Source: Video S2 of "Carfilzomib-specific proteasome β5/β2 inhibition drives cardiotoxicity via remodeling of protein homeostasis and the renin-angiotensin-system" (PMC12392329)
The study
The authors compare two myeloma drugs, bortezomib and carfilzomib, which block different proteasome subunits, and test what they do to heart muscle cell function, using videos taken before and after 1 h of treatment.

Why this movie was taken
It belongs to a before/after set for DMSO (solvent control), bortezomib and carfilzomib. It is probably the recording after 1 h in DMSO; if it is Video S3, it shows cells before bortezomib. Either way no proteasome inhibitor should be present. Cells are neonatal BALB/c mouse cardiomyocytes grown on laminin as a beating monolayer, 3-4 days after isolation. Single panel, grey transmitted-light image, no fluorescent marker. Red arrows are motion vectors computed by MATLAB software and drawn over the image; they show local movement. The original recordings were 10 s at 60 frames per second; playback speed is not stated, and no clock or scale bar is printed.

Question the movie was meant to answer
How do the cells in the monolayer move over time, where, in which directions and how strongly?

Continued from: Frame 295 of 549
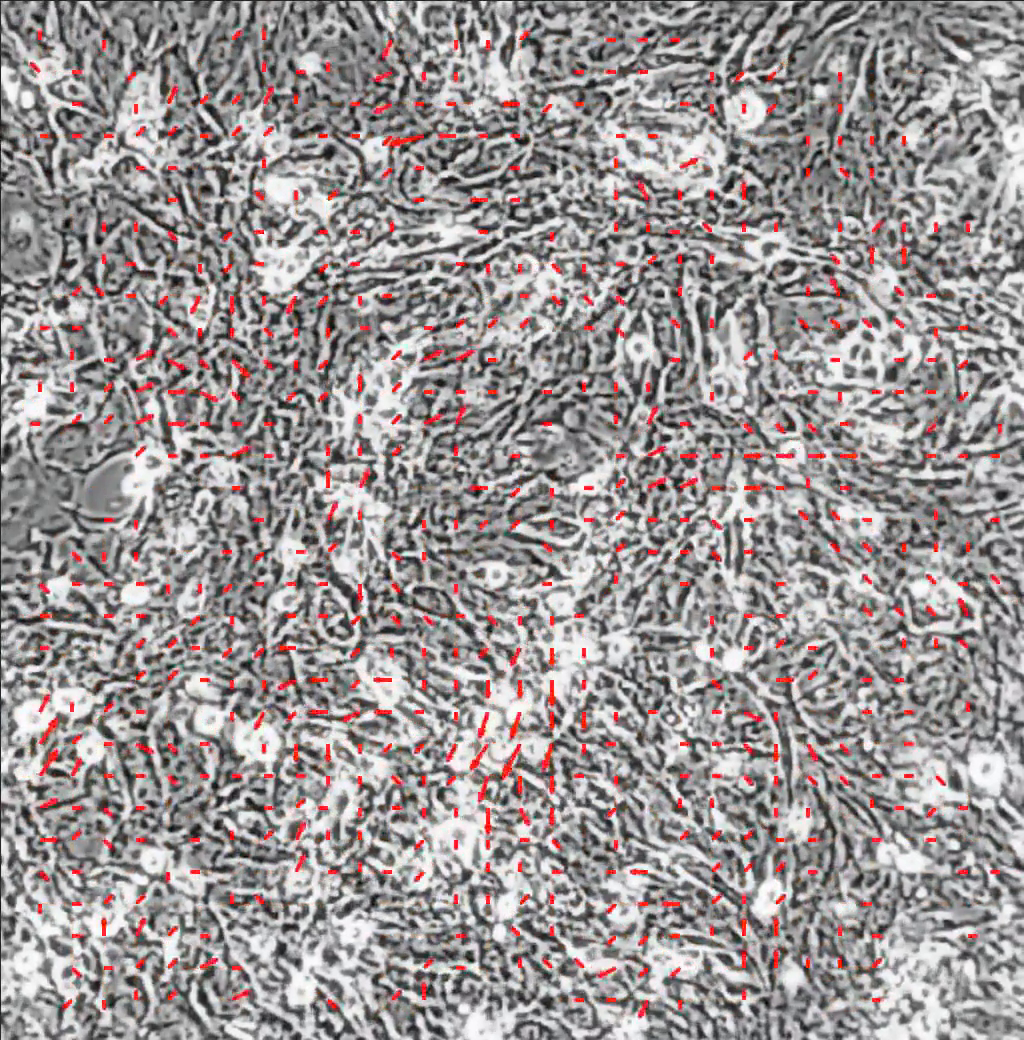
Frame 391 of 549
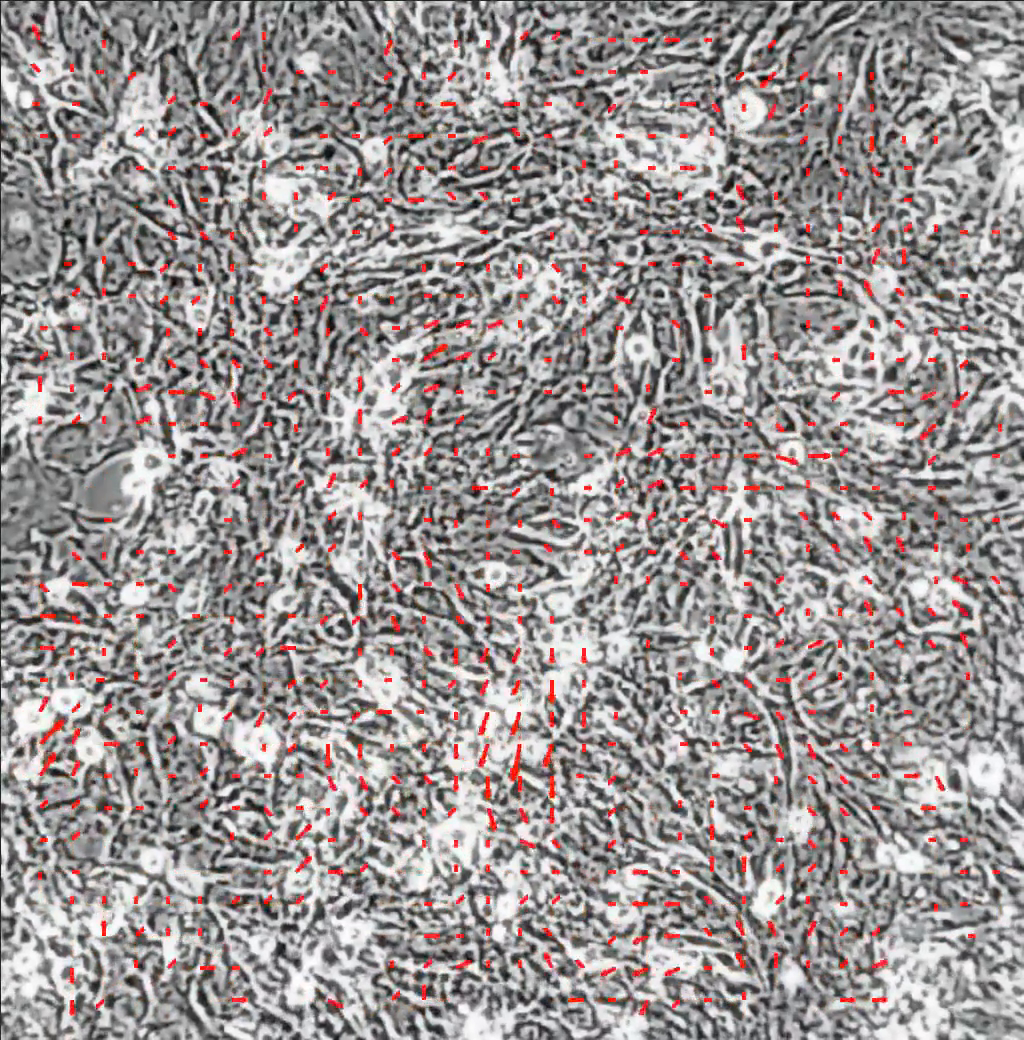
The monolayer has kept its rhythm and is again at the start of shortening, six beats after the last note. Nearly the same cells take the same directions as before, so beat timing has slipped by no more than a frame or two in about 1.6 s at the original rate, 1-2% on average. That steadiness fits one dominant pacemaker region whose impulses reach the whole sheet.

Cells come almost to rest before each new beat. Even at nearly four beats per second, calcium removal is therefore probably fast enough for most of the re-lengthening to finish, although residual tension would not show.

The first cells to stir lie mainly on the side of the broad cells and in the lower centre, with the rest following within about 0.03 s. This might hint at where activation arrives first, but cells that move farther would also be detected sooner.

Neighbours keep their places, so adhesion appears intact.

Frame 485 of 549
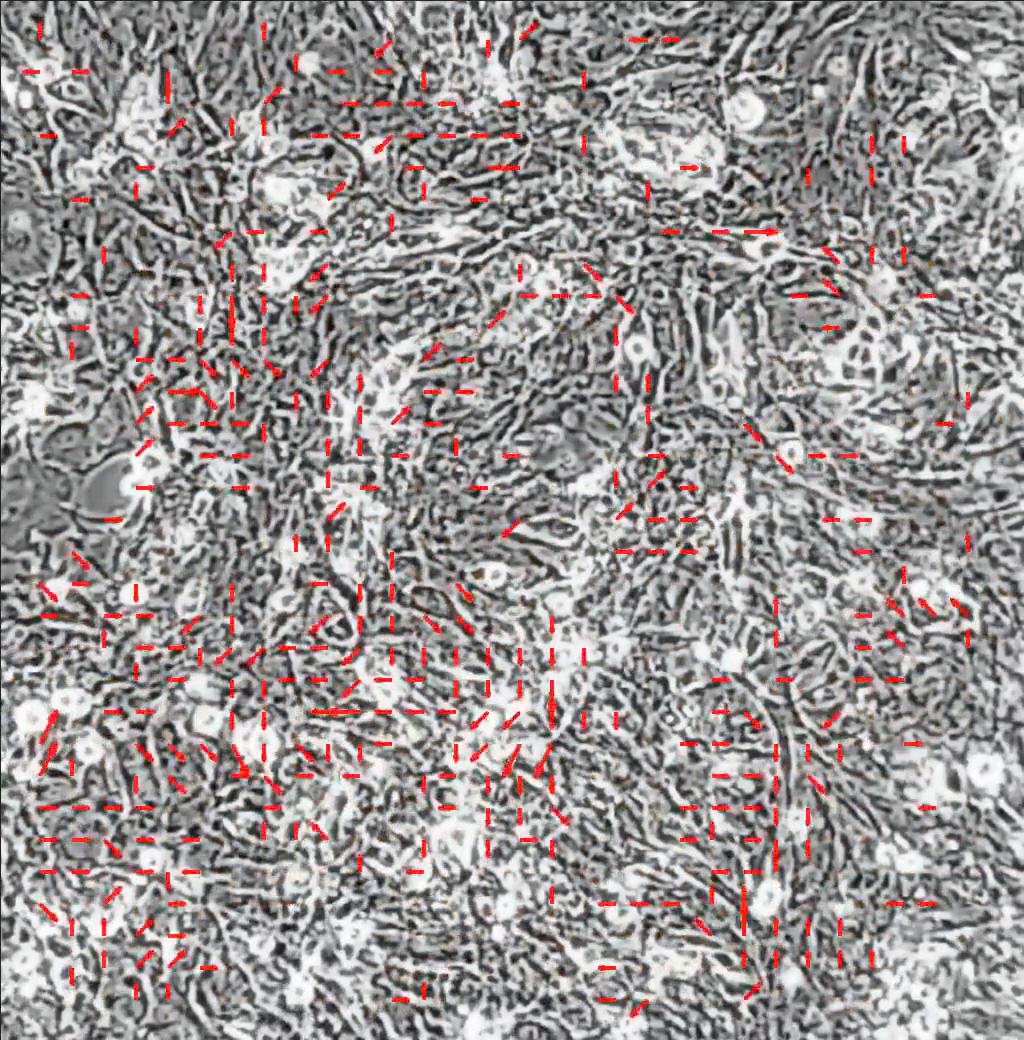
The monolayer has beaten for about six more cycles and is on the point of shortening again after near-complete rest. Cells in the lower centre pull in the direction they took at earlier onsets. The beat interval has lengthened very slightly and steadily, from about 15.7 frames in the opening beats to 15.9 here, roughly 1.5%. The cause is not visible; a small fall in temperature during recording or a gentle drift in pacemaker rate would both do. Cell excursions have not shrunk, and no group has dropped out, as expected of working contraction and gap junctions without inhibitor.

This is slightly earlier in the beat than the last note. Moving cells are again concentrated beside and below the broad cells and in the lower centre, while much of the opposite upper side has barely started. When each place is judged against its own full excursion, cells beside the broad cells lead the opposite upper side by about 0.01 s, but the lower centre does not lead; it is noticed early because it moves far. Even the real lead need not mark where activation arrives: in human stem-cell-derived sheets, contraction began at several sites while excitation spread in one direction (PMC7511828).

The bundle below the broad cells again pulled late, then moved apart as its neighbours came to rest, so its lag is reproducible.

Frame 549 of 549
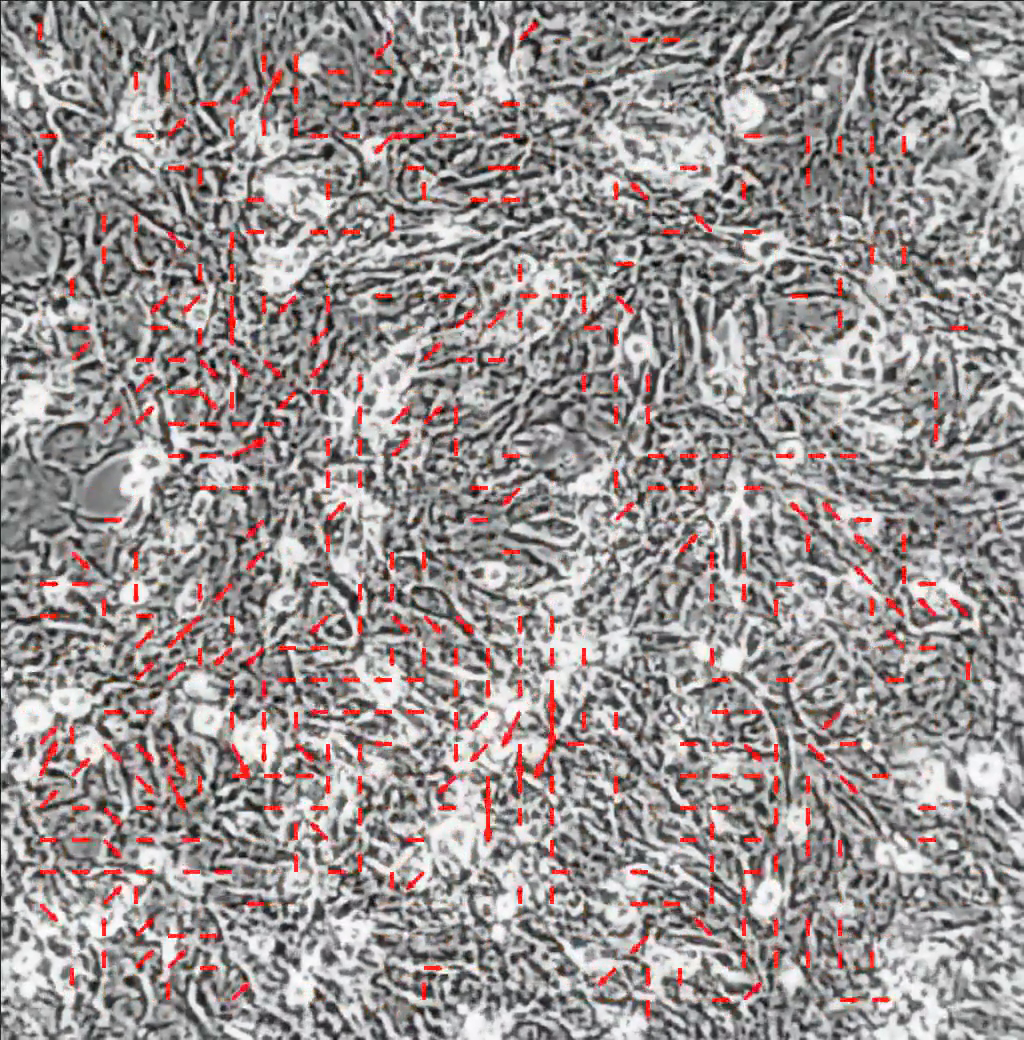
The monolayer has completed four more beats and is on the point of shortening again after a near-total standstill just beforehand, when calcium has probably fallen low enough for most cross-bridges to detach. From the onset near frame 105 to this one, about 28 beats average just under 16 frames, roughly 3.8 per second at the original rate. The interval has crept up to 16.0 frames, about 2% longer than in the opening beats. So gradual a change, without a missed or early beat, suits one dominant pacemaker region slowing slightly.

In the last full beat, lower-centre cells pull one way, pause, then return almost directly opposite, with re-lengthening again the slower phase. The bundle below the broad cells still pulls while its neighbours pause, so its lag persists to the end. Excursions are as large as in the first beats.

Movement direction therefore probably follows local cell alignment and pull from neighbours, while timing is shared across the sheet. The upper side opposite the broad cells again moves least at onset. This is stable beating with intact coupling, a useful inhibitor-free reference, although neither force nor calcium was measured.

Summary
A confluent sheet of neonatal mouse cardiomyocytes beats here as one coupled tissue. In such cells, action potentials spread through gap junctions, calcium release drives sarcomere shortening, and calcium removal plus elastic recoil restores length. The opening movement (frames 1-8) was the re-lengthening of a beat already under way. The sheet rested around frame 9, was shortening by frame 13 (0.2 s if one frame is 1/60 s) and turned near frame 17. This cycle then repeated just under every 16 frames (0.26 s, roughly 3.8 beats per second), giving 34 shortenings in 9.1 s. The interval lengthened gradually by about 2%, from 15.7 to 16.0 frames, with no missed or early beat. Most of the sheet was recruited within about 0.03 s. Most of the shortening took about 0.05 s, whereas re-lengthening took about 0.1 s and ended at different times in different patches.

Cells returned close to their starting positions after each beat, once a slow uniform shift of the whole field is set aside. That shift, shared by the still cells, was about twice a typical beat excursion by the end and is not migration. Average excursion stayed within a few percent from first beat to last. No detachment was evident, consistent with stable pacing, coupling and adhesion without inhibitor.

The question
This movie answers the question clearly for timing and direction, and for relative but not absolute strength. Nearly the whole sheet moves in each beat (frames 13 and 391), back and forth. Directions vary locally. Lower-centre cells converge during shortening and separate during re-lengthening (frames 13-17), while other spots are pulled open and then close, so cells also stretch one another. The same groups repeat their directions at matched phases (frames 105 and 549). Excursions are largest in the lower centre and below the broad cells and smallest across the upper sheet. The vectors compare positions about four frames apart, so they blur timing. They show movement, not force, and there is no scale bar. A drug effect cannot be judged from this recording alone.

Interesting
1. A bundle below the broad cells shortens about 0.03 s after the lower centre and re-lengthens late. It is first drawn the wrong way, and cells on its inner side later overshoot toward it, as if each stretches the other in turn. The lag recurs in every beat; whether late activation or load causes it is unknown. Voltage and calcium imaging with motion tracking, before and after cutting the bundle's connections, would separate these.

2. A few broad, smooth cells stay almost still while neighbours a short distance away oscillate throughout. They are probably non-muscle cells, perhaps firmly attached fibroblasts that anchor the nearby sheet. The stillness is clear, the identity is a guess. Vimentin and troponin staining with traction force microscopy would test it.

3. Relative to their own full excursion, cells beside the broad cells start about 0.01 s before the opposite upper side in an order that hardly changes between beats. The lower centre looks early only because it moves far. Confidence that this reflects activation order is low, since contraction can begin at several sites while excitation spreads one way, as seen in human stem-cell-derived sheets (PMC7511828). Fast optical mapping, then pacing from the opposite side, should shift the order if activation sets it.

